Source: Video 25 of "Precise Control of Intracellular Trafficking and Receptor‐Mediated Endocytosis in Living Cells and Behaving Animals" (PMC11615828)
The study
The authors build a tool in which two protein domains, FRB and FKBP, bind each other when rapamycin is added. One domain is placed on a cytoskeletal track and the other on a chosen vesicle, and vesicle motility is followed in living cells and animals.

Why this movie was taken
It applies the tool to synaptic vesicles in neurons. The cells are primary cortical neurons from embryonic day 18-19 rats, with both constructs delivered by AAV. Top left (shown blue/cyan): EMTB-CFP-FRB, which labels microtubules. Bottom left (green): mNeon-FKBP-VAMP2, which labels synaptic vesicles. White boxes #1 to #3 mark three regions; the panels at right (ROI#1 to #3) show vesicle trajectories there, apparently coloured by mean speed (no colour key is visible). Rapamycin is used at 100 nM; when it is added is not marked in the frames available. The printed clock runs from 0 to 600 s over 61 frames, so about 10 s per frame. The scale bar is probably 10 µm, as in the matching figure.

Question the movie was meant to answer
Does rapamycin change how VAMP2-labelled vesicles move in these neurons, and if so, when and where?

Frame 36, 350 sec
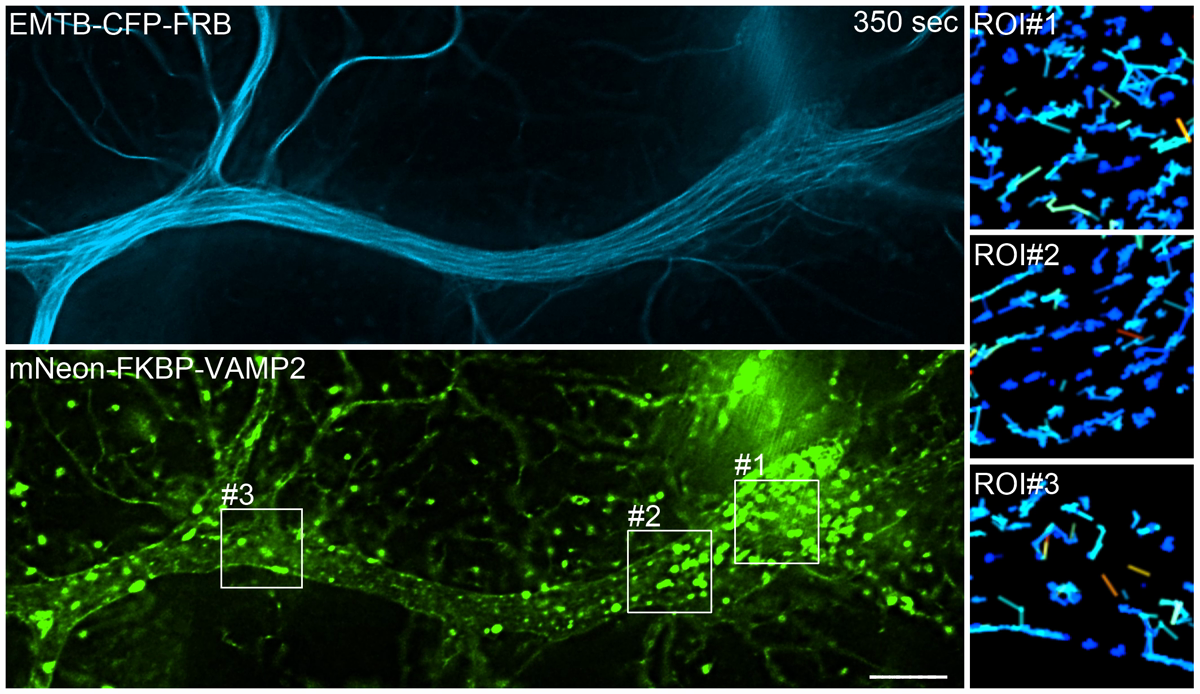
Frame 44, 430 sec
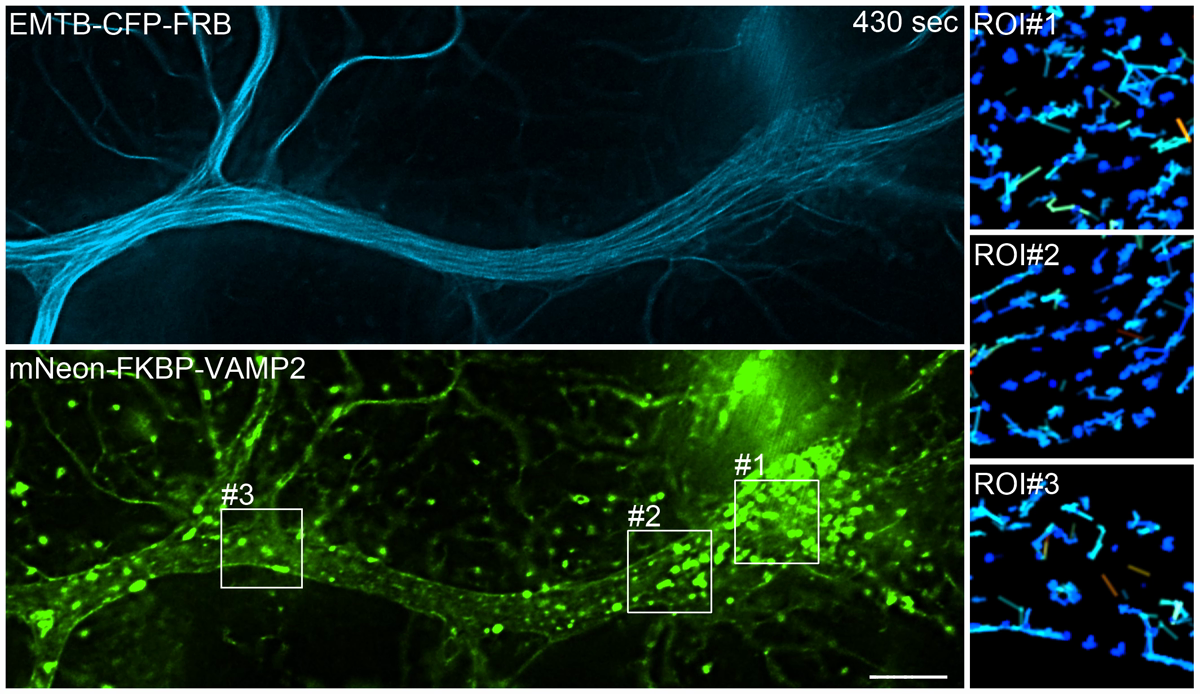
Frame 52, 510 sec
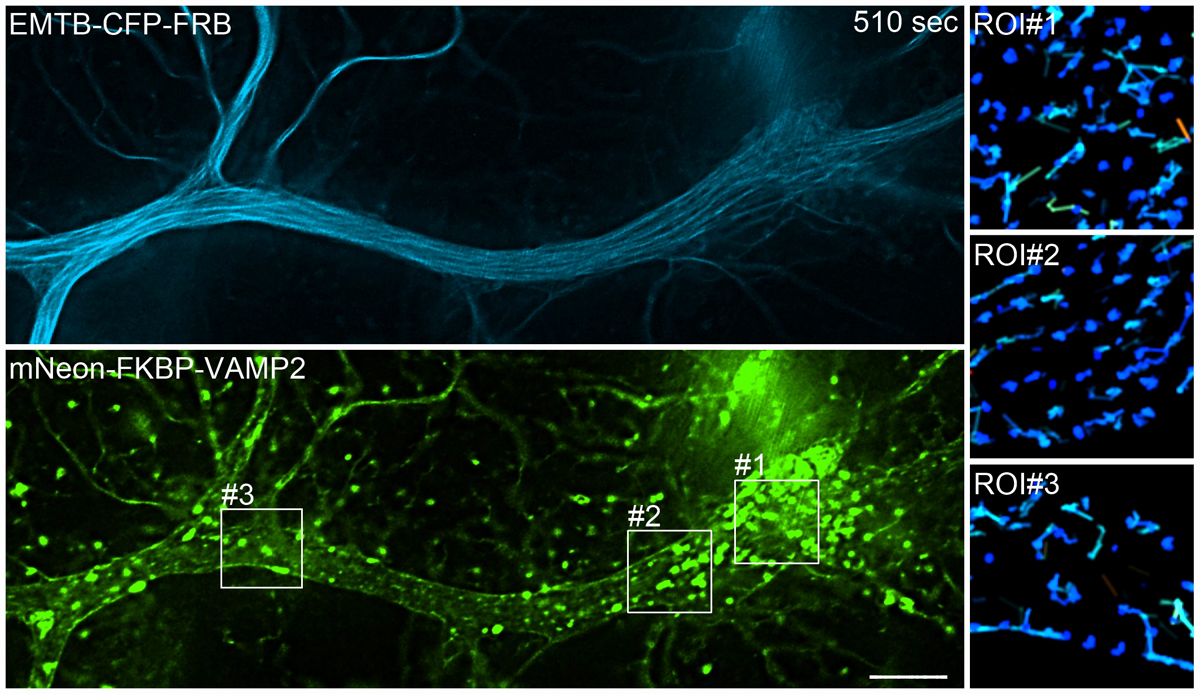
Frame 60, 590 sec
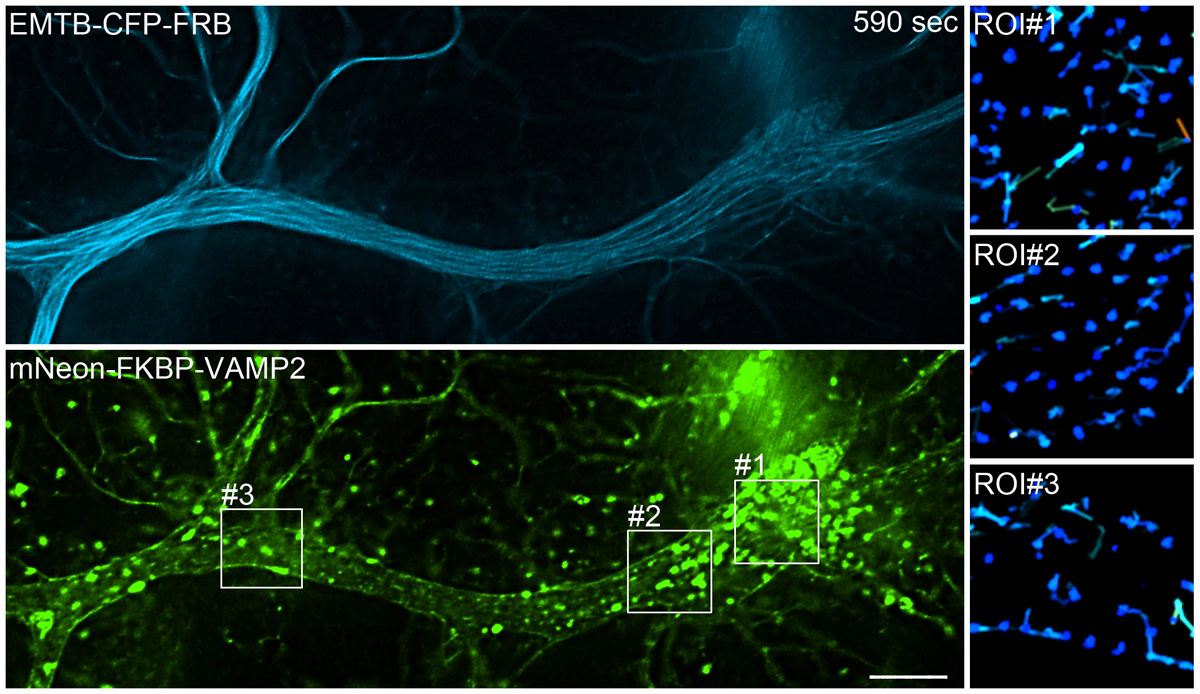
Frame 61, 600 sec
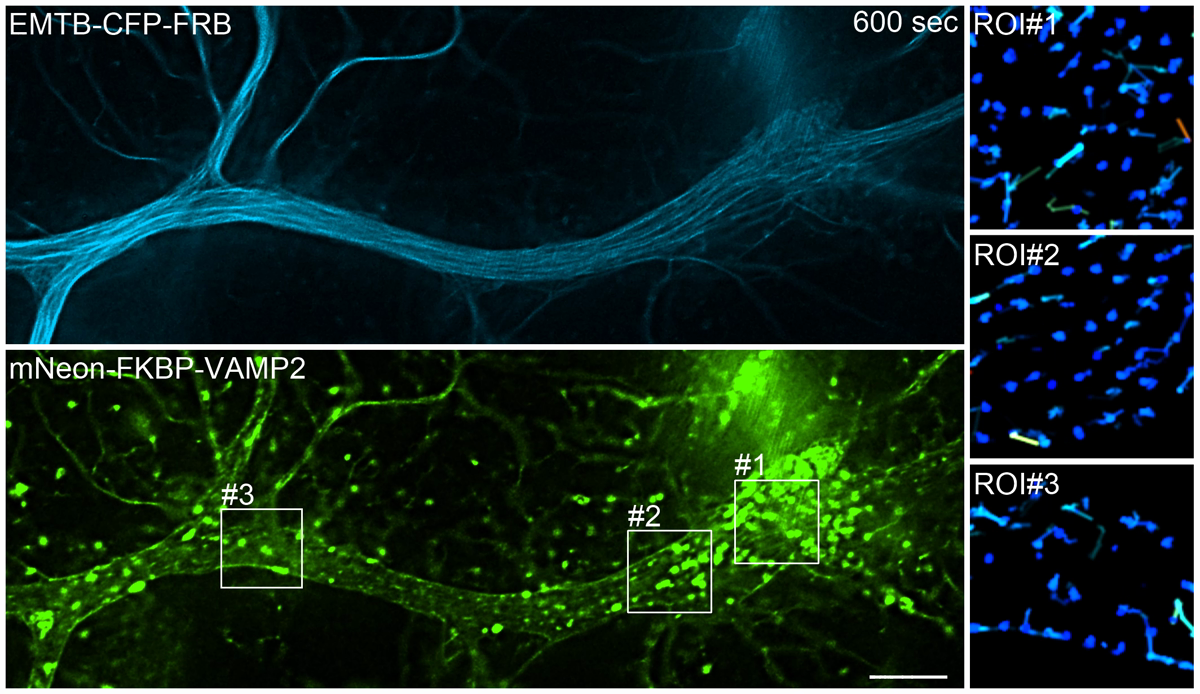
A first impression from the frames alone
VAMP2 goes from scattered puncta to continuous microtubule outlines after rapamycin, revealing a capturable pool the tracker never saw. In the frames, VAMP2 in the thin branches is punctate at baseline. It becomes line-like by about 320-350 s and keeps sharpening to the end, while the space beside the branches darkens. Large puncta stopping in place cannot by themselves make a continuous line. Inference: a second, mobile VAMP2 pool is being captured. It could be sub-resolution carriers, VAMP2 in nearby plasma membrane or tubular membrane, or soluble fragments that still carry FKBP. If so, the tool changes where VAMP2 is as well as how it moves, and the vesicle tracks report only part of the effect.

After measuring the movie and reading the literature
Rapamycin paints thin neurites' microtubules with vesicle protein
In one neuron field, soon after rapamycin is added a tagged synaptic-vesicle protein that was uneven and dotted along thin neurites becomes an almost continuous line on the microtubules, which suggests the tool also gathers protein that vesicle tracking does not see.

What cannot be tested here comes first. There is no vehicle or FRB-free neuron movie, no surface label and no raw data. This is one neuron field.

What is seen: before rapamycin, mNeon-FKBP-VAMP2 in thin branches near region 3 is uneven and dotted over a fainter, wider signal. After the drug label at 300 s it becomes a nearly continuous line along EMTB-labelled microtubules. On-axis VAMP2 rises in 4 of 4 traced branches. In the 2 clean ones the median goes from 57 to 103 and from 48 to 124 while the flanks fall slightly. Their baseline-dim positions brighten 2.1- and 3.0-fold, starting near 315 s with half-times of 22-28 s, while parallel axes dim. Across the field VAMP2 follows the microtubule template better (0.18 to 0.29); 5 of 5 shifted or mirrored templates stay near zero. Green ridges off CFP weaken.

What limits this: one branch already had 81% coverage at baseline; mean green on microtubule ridges over the whole field hardly rises; some darkening is fading; and there is late drift with some contrast loss in unpaired, though little in paired, puncta. Bleed-through has the wrong sign.

So the observation is right, and the inference right in part. Resolved vesicles merely stopping should not double the time-averaged signal where few were seen, so capture of a distributed mobile pool is likely (about 75%). Its carrier is untested. I lean to membrane VAMP2, because baseline green is wider than the bundle and narrows onto it. Against this, shaft rims persist and LAMP1, also a membrane protein, barely makes lines. A soluble fragment remains possible.

In the other movies (one cell per bait), soluble mNeon-FKBP and Rab5b coat microtubules strongly and Rab11a modestly. COS7 VAMP2 rises weakly, no more than the peroxisome marker, so it is not firm support. The optogenetic VAMP2 cell shows no line by eye. Three of three control cells show none. CFP loss does not track line formation.

The paper states translocation for soluble mNeon-FKBP (Fig S3). For neurons it reports speeds and tracks, and Fig 5c has no after-drug VAMP2 image. I found no account of VAMP2 relocalisation in the passages read or the searches. It is a new case of a known kind, and a caution that vesicle tracks may not show everything the tool moves.

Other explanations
1. Soluble FKBP-mNeon (fragment or uninserted VAMP2), about 20%; a version of the same capture. For: soluble mNeon-FKBP and Rab5b give the same smooth coating. Against: t1/2 18-28 s after a ~15 s lag versus the paper's 4.9 s FRET for soluble mNeon-FKBP, but sampling, mixing and cell type differ, so weak.
2. Only resolved vesicles stopping, less motion blur: about 10%. For: flicker falls; the paper's slowing t1/2 of 13.6 s is similar. Against: the time-mean in dim positions doubles or triples.
3. Focus or stage change at drug addition: about 10%. For: late drift, slight CFP widening, the loss of contrast in unpaired puncta, and rising in-plane green integral. Against: onset shifts at most 0.5 px, CFP does not sharpen, paired puncta nearly stable, gain confined to CFP ridges.
4. CFP bleed-through: <2%, wrong sign. FRET emission in the green channel would still need bound mNeon; filters for this movie are not given.
5. Rapamycin effect without tethering: about 3%. CFP-poor structures weaken and FKBP-free TGN38 shows no lines in 1 of 1 COS7 cell, but neurons were not tested.

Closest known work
Nearest: PMC11615828, the source (opened; passages and figures): same tool, soluble mNeon-FKBP coats microtubules. What is left as new: the same coating by a vesicle membrane marker, VAMP2, in thin neurites, in 1 field.
PMC9763335 (optoSynC; opened, keyword passages): light clusters synaptic vesicles through CRY2 and mentions possible tool aggregates in the plasma membrane. Differs: no microtubule tether or line-like redistribution.
Not opened (search openings only): PMC7578807, recycling vesicles mix active bouts and free diffusion along axons; PMC4619507, VAMP2 on small vesicles in spines.
Three searches on surface VAMP2 found no direct measurement in their openings; three on inducible trapping found no report of VAMP2 coating microtubules. Titles and abstracts only, so absence is weak.

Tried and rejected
Whole-frame registration locked onto borders and labels; replaced by a label-free crop. First puncta focus test was biased by selecting on baseline; repeated with 70 paired puncta. CFP loss as a measure of occupancy: rejected (S3 and S4 LAMP1 lose CFP without lines, Rab11a makes lines without CFP loss). COS7 VAMP2 line index as a repeat: downgraded, as Pex rises equally. Slow kinetics against a soluble pool: field fits 43-45 s, branch fits 18-28 s, so only weak. Thick, saturated shafts not measured.

